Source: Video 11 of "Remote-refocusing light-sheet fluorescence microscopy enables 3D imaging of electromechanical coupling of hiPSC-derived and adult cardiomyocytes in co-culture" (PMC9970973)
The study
The authors place freshly isolated adult rat left-ventricle cardiomyocytes on a layer of cardiomyocytes derived from human induced pluripotent stem cells (hiPSC-CM), and use a fast remote-refocusing light-sheet microscope to study how the two cell types interact at different co-culture times, with or without a contraction blocker.

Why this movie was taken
It is an example from day 0 (about 4 h of co-culture), without the blocker and without electrical pacing. Cells are loaded with the calcium dye Fluo-4 (brighter when calcium rises). A single panel (labelled YX) shows a maximum intensity projection of the Fluo-4 channel along z. Colour gives height above the coverslip, not calcium: cyan 0 µm to red 30 µm (colour bar at right); brightness gives the Fluo-4 signal. Two adult cardiomyocytes, left and right, lie in the field with the hiPSC-CM layer beneath. Volumes were taken at 4 per second, 60 in all; the clock runs from 0.0 to 14.8 s. Scale bar 20 µm.

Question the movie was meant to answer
How does calcium behave over time in each adult cell and in the hiPSC-CM layer, and is there any relation between them?

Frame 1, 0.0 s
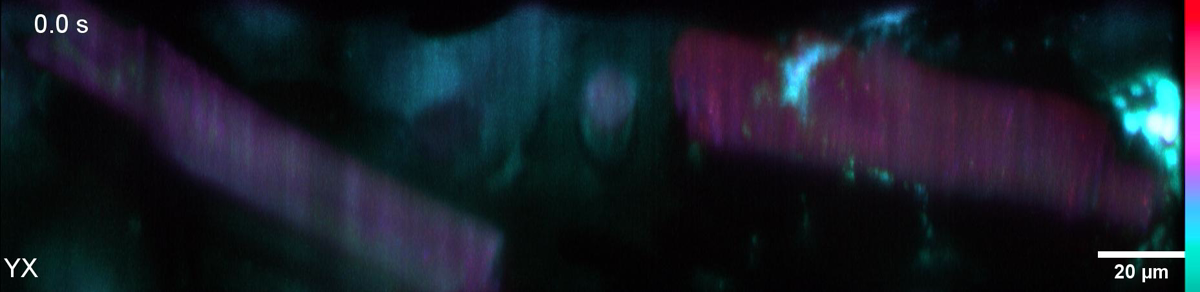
Two kinds of heart muscle share this dish: rod-shaped adult rat ventricular cells, with mature T-tubules and sarcoplasmic reticulum (SR), and an underlying layer of flatter, immature hiPSC-CMs. In a healthy adult myocyte, an action potential opens L-type calcium channels, whose influx triggers ryanodine receptors to empty the SR almost synchronously. SERCA and the sodium-calcium exchanger then clear the calcium. Adult ventricular cells normally stay quiet unless stimulated, whereas hiPSC-CMs often pace themselves. An overloaded or damaged adult cell can instead release calcium spontaneously, as a wave that travels from one site. Without pacing or a contraction blocker, the movie tests whether the layer drives the adult cells, or each acts alone; after about 4 h, functional gap junctions are probably few.

Both adult cells keep an elongated rod shape, and their Fluo-4 signal is low and fairly even, with no local wavefront, which fits diastolic rest. The right cell lies higher above the coverslip than the left. The layer glows unevenly at low height, which could reflect dye loading or calcium level; one frame cannot separate them. The intense clumps beside and beneath the right cell are probably dye-loaded debris or dying cells. The fine vertical streaks may be illumination striping, so I would not read them as sarcomeres.

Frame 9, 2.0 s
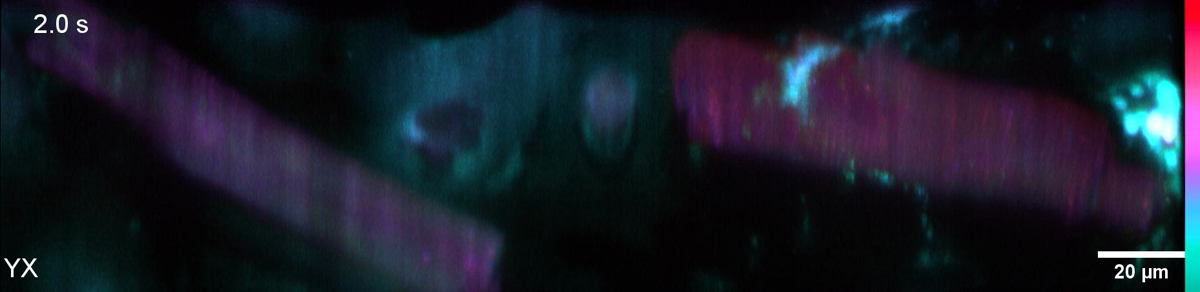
A cell of the layer, lying between the two adult cells, begins a local calcium release, while both adult cells stay at diastolic rest apart from single brief spots. Fluo-4 first rises at about 1.2 s, at the upper margin of a dim body roughly 15 µm across. By 1.8 s that site has faded and the signal lies along the opposite margin, and by 2.0 s it is strongest at the end facing the left adult cell.

Signal shifting between sites over nearly a second argues against an action potential, which would raise calcium almost together across the cell. It fits a slow spontaneous wave, probably ryanodine or IP3 receptor release recruiting neighbouring stores by diffusion; hiPSC-CMs are known to use both (PMC3069979). The dim body may be a poorly loaded cell or a vacuole.

The rest of the layer is meanwhile losing signal: a rounded area in the patch falls by about 16%, as do layer cells elsewhere, while the right adult does not dim. Bleaching would probably affect both, so the layer is more likely still clearing calcium from a beat before the movie began.

Compact spots about 2-3 µm wide flash for one volume in each adult (left at 0.8 and 1.5 s, right at 1.0 s), as calcium sparks would. Neither cell shows a wavefront or shortens, so nothing suggests coupling yet.

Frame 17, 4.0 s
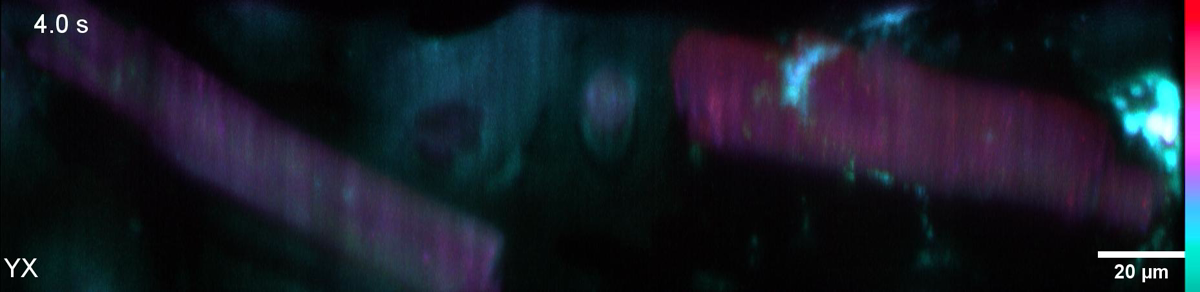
The layer cell completes its calcium release and slowly clears it, while both adult cells stay at rest. By 2.2 s Fluo-4 has spread from the end facing the left adult cell around the dim body, across it and into the adjoining low cytoplasm, and its signal is then at its highest. Roughly half of it is gone by 2.8 s, a quarter remains at 3.2 s and about a tenth at 4.0 s, probably removed by SERCA and sodium-calcium exchange. The gradual recruitment still suits a local wave, and the rest of the layer shows no matching rise, only its continuing decline.

The dim body itself brightens and sits higher than its surroundings, so an inert vacuole is now less likely than a rounded cell or a thicker part of one.

The left adult cell, only micrometres away, neither flashes throughout nor shortens, so this release did not trigger it. Compact spots 2-3 µm wide appear for single volumes at different places in both adults: in the left at 2.5, 3.0, 3.8 and 4.0 s, and in the right at 3.0, at 3.8 near one edge (the clearest) and at 4.0 s. Their size and brevity fit calcium sparks, in which a cluster of ryanodine receptors opens and empties a little local SR; none spreads.

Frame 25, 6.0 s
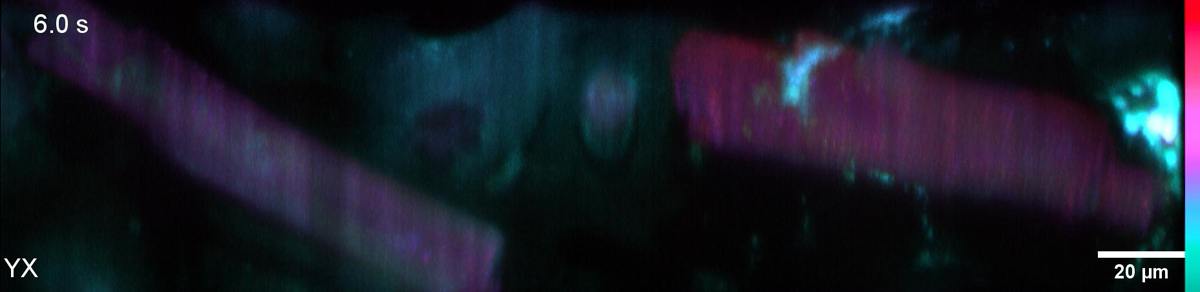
Both adult cells stay in diastole while single release sites inside them go on firing, and the layer cell makes a second, weaker local release. In the right adult, a compact Fluo-4 spot about 2-3 µm across appears mid-cell at 4.8 s and is gone by 5.0 s; another, about 9 µm away and higher in the cell, appears at 5.2 s, where a fainter one had flashed at 4.5 s. The left adult fires more often than at first, with spots at 5.0, 5.2 and 5.5 s, mostly at different places. Such small, brief events fit calcium sparks, and one site firing twice suggests an especially sensitive cluster. At four volumes per second, their true duration and number remain unknown.

No spot spreads into a wave, and neither cell shortens. Probably SR load is too low, or release sites too insensitive, for one site to ignite its neighbours.

In the layer, Fluo-4 rises again at 5.5 s at the end of the dim body facing the left adult, the site that led the peak of the first release. By 5.8 s it has spread faintly over the body's upper margin, and by 6.0 s it is nearly gone. It reaches only about a sixth of the first release's height, some 3 s after that peak, so the store may have been only partly refilled. Neither adult changes with it.

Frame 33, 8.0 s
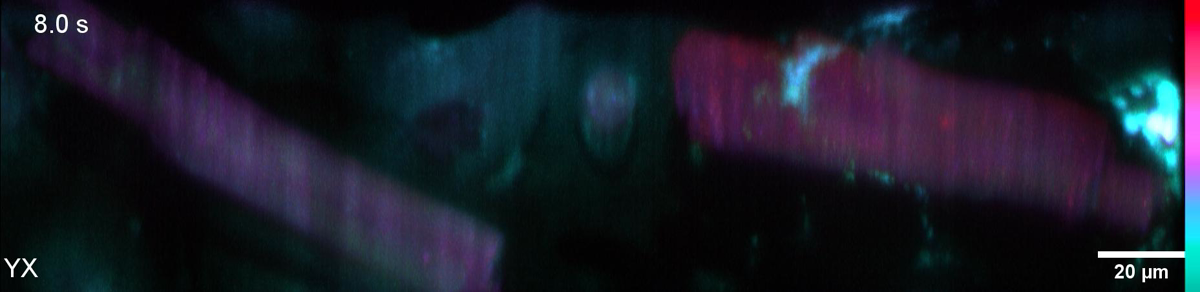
The left adult cell, still in diastole, keeps firing release sites about as often as in the previous two seconds, and once in a small group. At 6.2 s Fluo-4 rises in a patch about 4 µm long near one edge of the cell, with a fainter spot about 6 µm away. That is larger than the usual 2 µm spark, so a few neighbouring ryanodine receptor clusters probably opened together, or one ignited the next. By 6.5 s both are gone and no wavefront has left the site, so recruitment died out locally.

Two separate spots follow at 7.2 s, and several smaller ones at 7.5 and 7.8 s, at different places and heights; that region is quiet again at 8.0 s. The left cell's resting signal also creeps up by a few per cent, which could reflect slow calcium loading. In the right cell a single spot lights at 8.0 s, high in its mid-part, at the same place as at 4.5 and 5.2 s. One cluster there thus reopens repeatedly, unlike the scattered sites of the left cell; repeated sparks at one site are seldom seen in resting adult rat myocytes (PMC3567046).

Neither cell shortens, and the layer patch stays at baseline, so these sparks arise without any visible layer activity.

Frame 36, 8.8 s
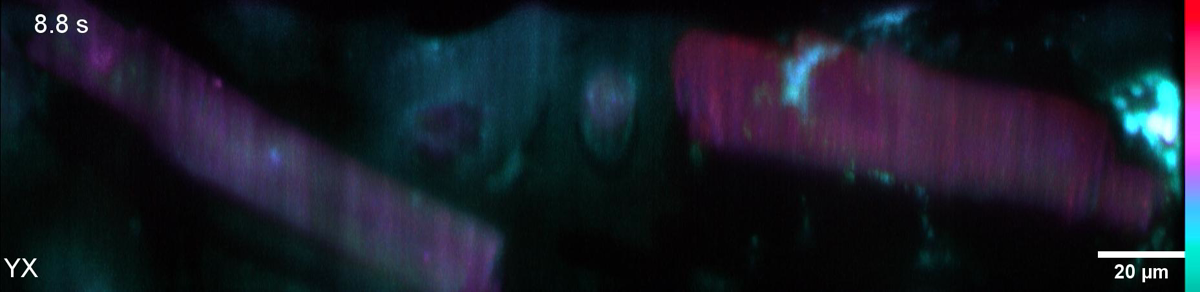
The layer cell between the two adults starts a third local calcium release, about 7 s after its first and under 3 s after the weak second, while both adult cells remain in diastole. At 8.2 s Fluo-4 rises sharply at the end of the dim body facing the left adult cell, where the earlier two also became strong. By 8.5 s the signal has moved a few micrometres into the body. At 8.8 s it is weaker at any one point but covers much more of the body and its upper margin, about 280 µm² against 65 µm² at 8.2 s, so release is still spreading rather than ending. That again fits slow, local store release recruiting neighbours. Repeated firing at one site is known for hiPSC-CM sparks (PMC3567046); the intervals here are uneven, so no rhythm is established.

The left adult cell keeps sparking: one spot at 8.5 s, then in the single volume at 8.8 s another about 6 µm away, one at the cell edge, one near the layer cell and a patch about 5-8 µm wide near its far end, the largest yet in this cell. That patch lies some 75 µm from the layer release, and sparks preceded it, so shared timing is probably coincidence. Several sites active at once do suggest a well-filled, sensitive SR. No wave has started and neither adult shortens.

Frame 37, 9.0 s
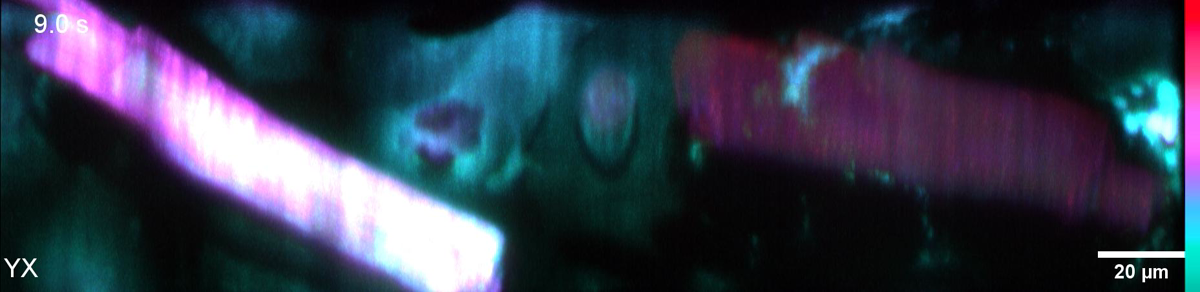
The left adult cell fires a whole-cell calcium transient: between 8.8 and 9.0 s, Fluo-4 jumps from diastolic level to near display saturation along its roughly 120 µm visible length. A single spontaneous wave, about 118 µm/s in rat heart (PMC9842683), would cover only some 30 µm in that time, so an action potential probably opened L-type channels and triggered SR release throughout. Waves seeded at several of the sites active at 8.8 s are a weaker alternative, since none of these sites had spread before. The dimmer bands were already dim at rest, so they more likely show shadowing or dye loading than uneven release. The cell has not shortened.

In the same volume the layer brightens broadly: in the patch between the adults, around the rounded cell nearer the right adult, beyond the left cell, and in a layer cell at the right adult's far end. That breadth differs from the earlier local releases and suggests an action potential spreading through the layer. Scattered light from the left cell may add a little.

This is the first sign of a layer-adult link, by gap junctions or another influence, but the order is unresolved and one coincidence is possible. The right adult stays at rest although layer cells rise at both its ends, so any link is not shared by both.

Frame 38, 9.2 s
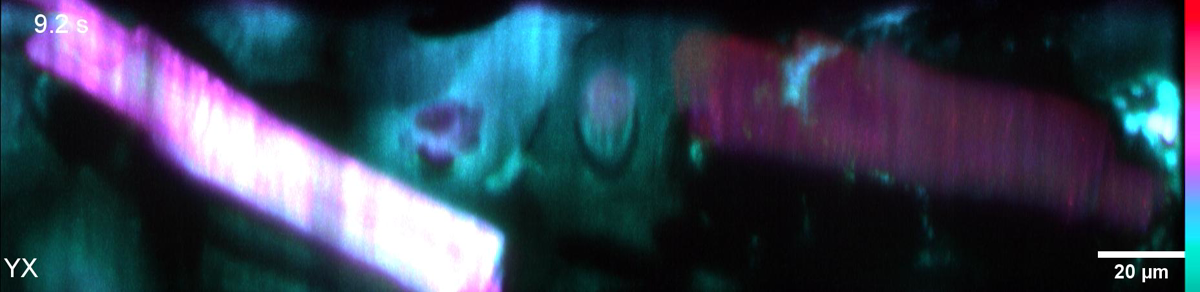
The layer's calcium transient is still climbing while the left adult cell has reached its peak. Between 9.0 and 9.2 s, Fluo-4 rises by about 40% in the patch between the adults, and also in the surrounding low cytoplasm and in the layer beyond the left cell, whereas the parts of the left adult below display saturation stay level. Scattered light from that adult therefore cannot explain the layer's rise.

The slower upstroke fits immature hiPSC-CMs: with few T-tubules, calcium enters mainly at the surface and reaches inner stores partly by diffusion. A later peak need not mean a later start, so which cell led remains open. The earlier release site already stands near its own maximum and gains only a little, while the patch farther away gains most, so this is not simply that local wave spreading.

The left adult's visible end does not move despite high calcium; attachment or weak contraction may limit shortening. The right adult remains at rest, so the layer's activity has still not recruited it.

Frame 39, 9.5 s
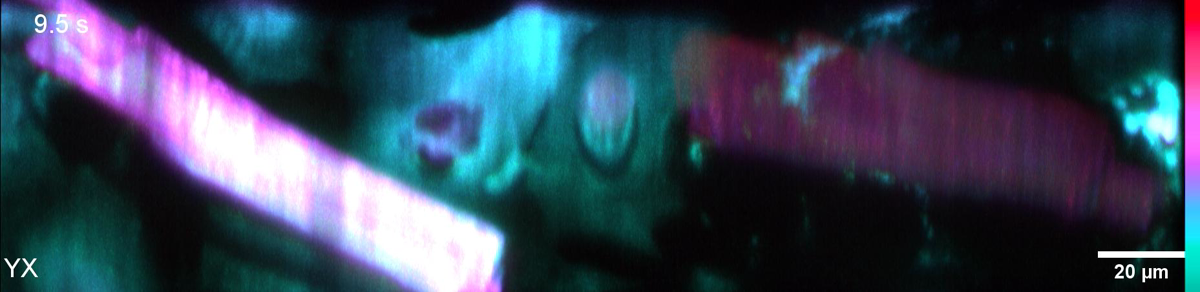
Most of the layer is still gaining calcium while the left adult cell has begun a slow decline. Between 9.2 and 9.5 s, Fluo-4 rises again in the patch between the adults, in and around the rounded cell nearer the right adult, and in the layer cell at the right adult's far end. The layer's upstroke has now lasted through at least three volumes, fitting the slow calcium entry and store release of immature cells. All of these regions began to rise in the same volume and no front crosses them, as expected from shared depolarization. The exception is the dim body and its release site, which have already levelled off or begun to fall: they were releasing before the others and peak first.

The left adult stays very bright and dims by only a few per cent, most clearly toward its far end, so SERCA and sodium-calcium exchange are only starting to win. That is slow for a rat myocyte, though display or dye saturation may hide part of the fall. Cooling, heavy calcium load or prolonged depolarization could each contribute; current from the layer's longer action potential is only a guess.

The right adult remains at rest, even beside the active layer.

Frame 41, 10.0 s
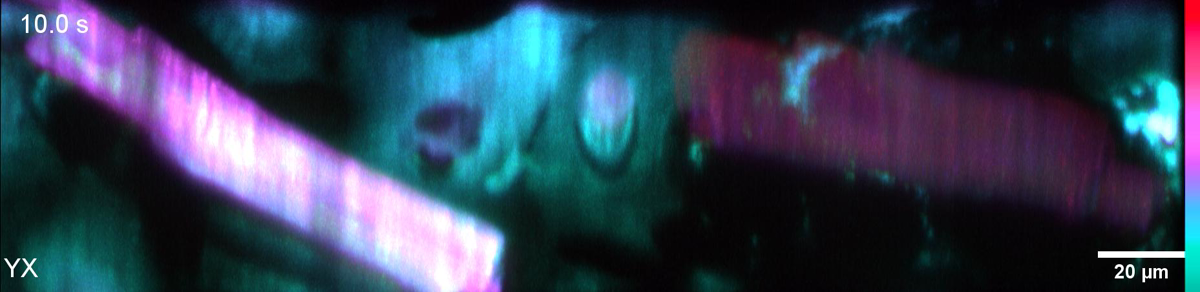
The left adult cell is now clearly clearing calcium, while the layer patch passes the top of its transient. Between 9.5 and 10.0 s, Fluo-4 falls along the adult's whole visible length, by roughly a fifth of its rise where the display is not saturated. No trailing edge crosses the cell, so removal is distributed, as expected from SERCA along the SR network plus sodium-calcium exchange at the surface and T-tubules. A full second after the upstroke the cell is still far above rest, so the slow recovery is real and not only saturation. Its visible end still does not move.

In the layer, the patch peaks at about 9.8 s, and the dim body, which peaked first, has already lost more than a quarter of its signal. The rounded cell nearer the right adult instead gains about another fifth, in both its higher part and its low margin. Neighbouring layer regions thus probably share a trigger but differ in calcium handling, or include compartments such as a nucleus that fill more slowly. The layer's later turnover still does not show which cell type fired first.

The right adult remains in diastole.

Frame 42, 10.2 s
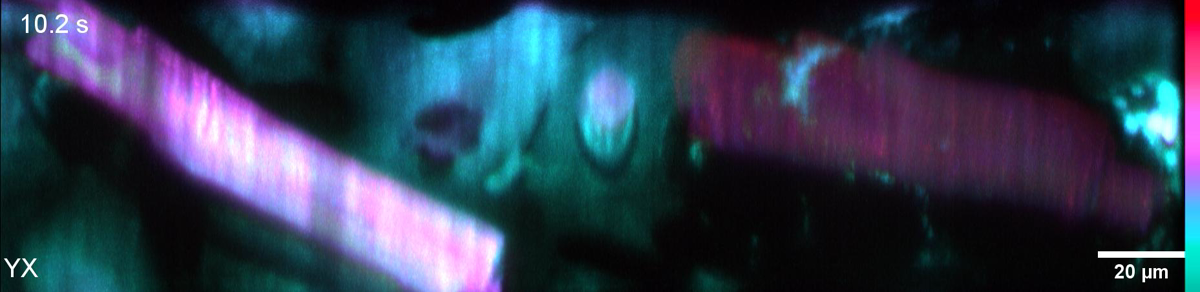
Both the left adult cell and the layer patch beside it are now clearing calcium, the adult faster. Between 10.0 and 10.2 s, the adult's Fluo-4 falls again along its visible length, most clearly toward the far end, while the near end stays brighter. The dim bands across the cell lie where they lay at rest, so they reflect shadowing or dye loading and not segments that release or clear calcium differently.

In the layer, the strip between the dark lobes of the dim body fades most, by about a fifth, and the patch as a whole by several per cent. The patch is therefore past its peak, with SERCA and sodium-calcium exchange beginning to outpace entry and release. The dim body is losing calcium, not starting another local release. The rounded cell nearer the right adult behaves differently: its low margin has just turned over, but its higher part still gains a little. In rat myocytes nuclear calcium rises later and falls more slowly than cytosolic calcium (PMC6373492), so that higher part may contain the nucleus.

Neither adult cell visibly shortens. The right one stays at diastolic rest, with one brief spark-like spot about 2-3 µm wide past its middle.

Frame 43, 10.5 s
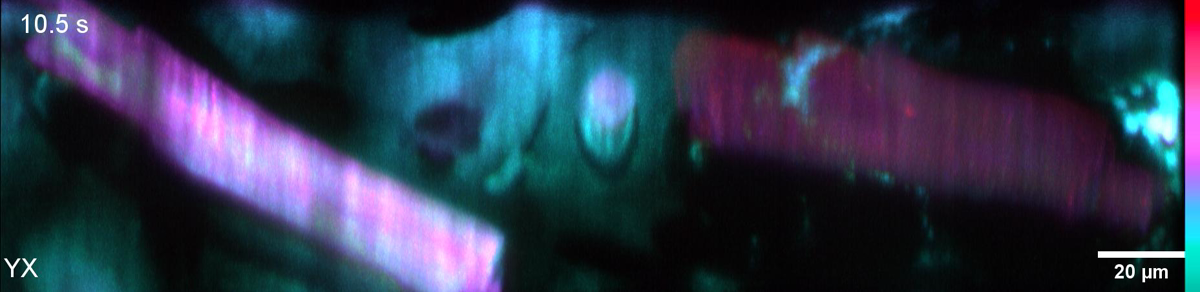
The left adult cell keeps lowering its calcium and the layer patch is now falling with it, so removal exceeds entry and release in both cell types. Between 10.2 and 10.5 s, Fluo-4 drops along the adult's whole visible length, leaving only a few near-peak areas in its middle and near end. The far end is dimmest, and as it darkens, a strand roughly 10 µm long with a small patch beside it, both coded lower than the surrounding cytoplasm, fades less. That could be a slower-clearing compartment such as a nucleus, or layer signal showing from beneath; one projection cannot tell.

The patch between the adults fades more evenly than before, whereas the rounded cell changes little, in keeping with its later turnover.

The right adult stays in diastole, with one compact spot about 2 µm across in its middle, probably another spark. Its release sites can therefore still open, so missing whole-cell excitation, rather than empty SR, better explains its silence. Neither adult visibly shortens.

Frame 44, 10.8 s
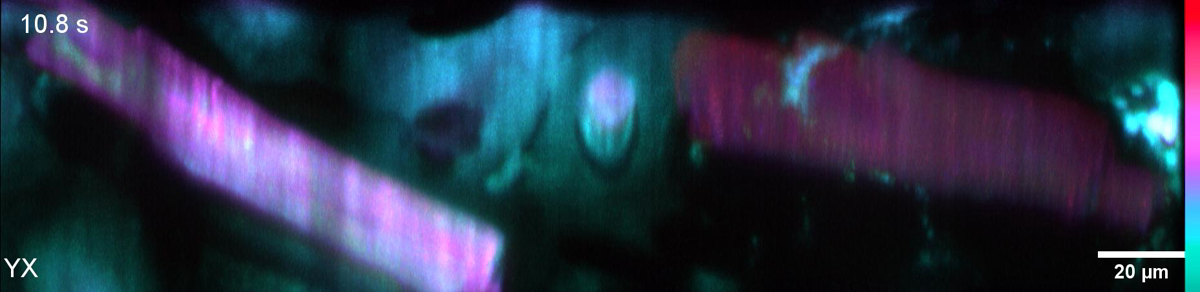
The left adult cell is still clearing calcium at a steady rate: Fluo-4 falls by about 8% mid-cell and more toward the far end between 10.5 and 10.8 s, and the near-peak areas in its middle and near end shrink again. Where the display is not saturated, the excess over rest is falling with a time constant of roughly 1.2 s, about three times the 0.4 s reported for paced rat myocytes at room temperature (PMC6373492). SERCA and sodium-calcium exchange are therefore working against a heavy load, or some entry or SR leak persists. No new whole-cell release interrupts the fall.

Toward the far end, the low-lying strand and patch stand out more because the cytoplasm around them keeps dimming. The strand's roughly 10 µm length along the cell axis would suit a nucleus, where calcium is known to decay more slowly, but layer signal from beneath remains possible.

The layer patch falls by about 9%, while the higher part of the rounded cell barely changes. The right adult's spot has gone within one volume, as a spark should, leaving that cell in diastole and unrecruited.

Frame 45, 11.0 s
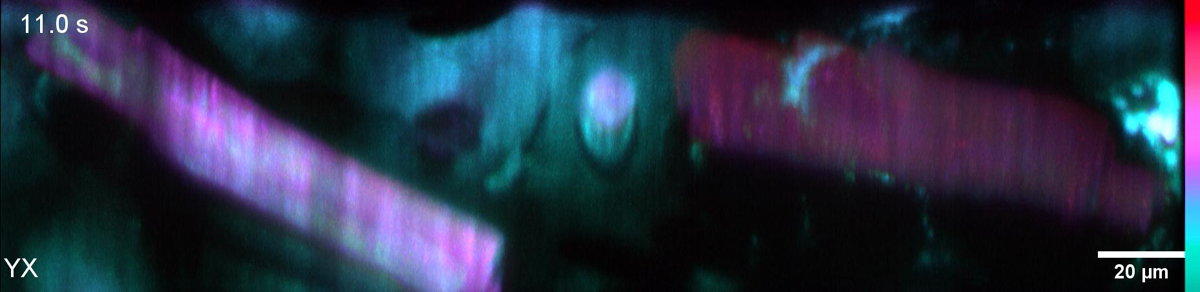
The left adult cell continues its clearance, with no new release and no return to diastole yet about 2 s after its upstroke. Between 10.8 and 11.0 s, its Fluo-4 falls by about a tenth, mid-cell as well as toward both ends. No front travels along the cell, so removal by SERCA and sodium-calcium exchange still looks distributed.

The dim bands reappear as the signal drops below saturation. They cut obliquely across the cell, parallel to the fine streaks rather than square to its long axis as sarcomeres would be, which again points to shadows in the light sheet. The overall fall does not depend on them.

The layer patch also loses about a tenth of its signal, so patch and adult are now clearing at similar relative speed, although the patch peaked later. The higher part of the rounded cell holds its signal while its low margin falls. The right adult stays in diastole, and neither adult visibly shortens.

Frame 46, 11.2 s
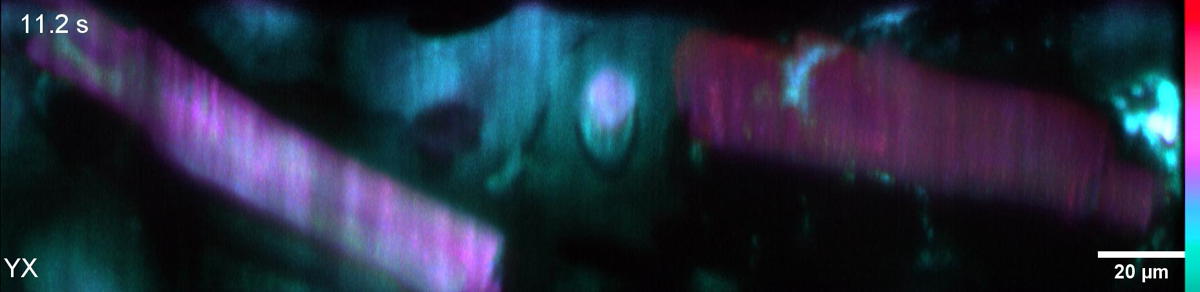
The left adult cell keeps clearing calcium at the same steady pace, now more than 2 s after its upstroke, and does not release again. Between 11.0 and 11.2 s, Fluo-4 falls by roughly a tenth along its visible length, mid-cell included. The fine bright streaks partly change in strength from one volume to the next while the overall level drops, which supports shadowing in the light sheet over fixed segments of differing calcium handling.

The cell is still well above diastole, but the excess shrinks by about a fifth in each volume, a time constant near 1 s. A constant fractional loss suits removal that scales with calcium, as SERCA and sodium-calcium exchange do over this range. It is slow for a rat myocyte, perhaps because the membrane remains partly depolarized, which this dye cannot show.

The layer patch falls by about 9%. The rounded cell's low margin also falls while its higher part, which may contain the nucleus, has only just begun to. The right adult stays in diastole, and neither adult visibly shortens.

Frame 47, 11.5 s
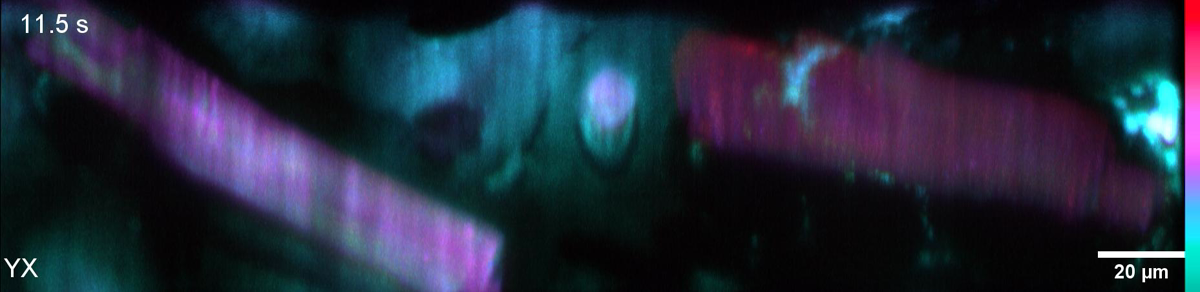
The left adult cell is still lowering its calcium about 2.5 s after the upstroke: between 11.2 and 11.5 s its Fluo-4 falls by about another tenth along the visible length, including mid-cell, without a front or a new release. It remains at roughly twice its diastolic signal, with the excess still shrinking by about a fifth per volume, so clearance by SERCA and sodium-calcium exchange continues to outrun entry and SR leak at an unchanged relative rate.

The sparks that preceded the transient have not visibly returned in this cell. Its release sites may be recovering while the SR refills, but the raised cytosolic signal could equally hide small events, so their absence does not show that the stores are empty.

The layer patch between the adults falls by nearly a tenth, while the higher part of the rounded cell nearly holds its signal, keeping the slower recovery seen there. The right adult stays in diastole, still not recruited, and neither adult visibly shortens.

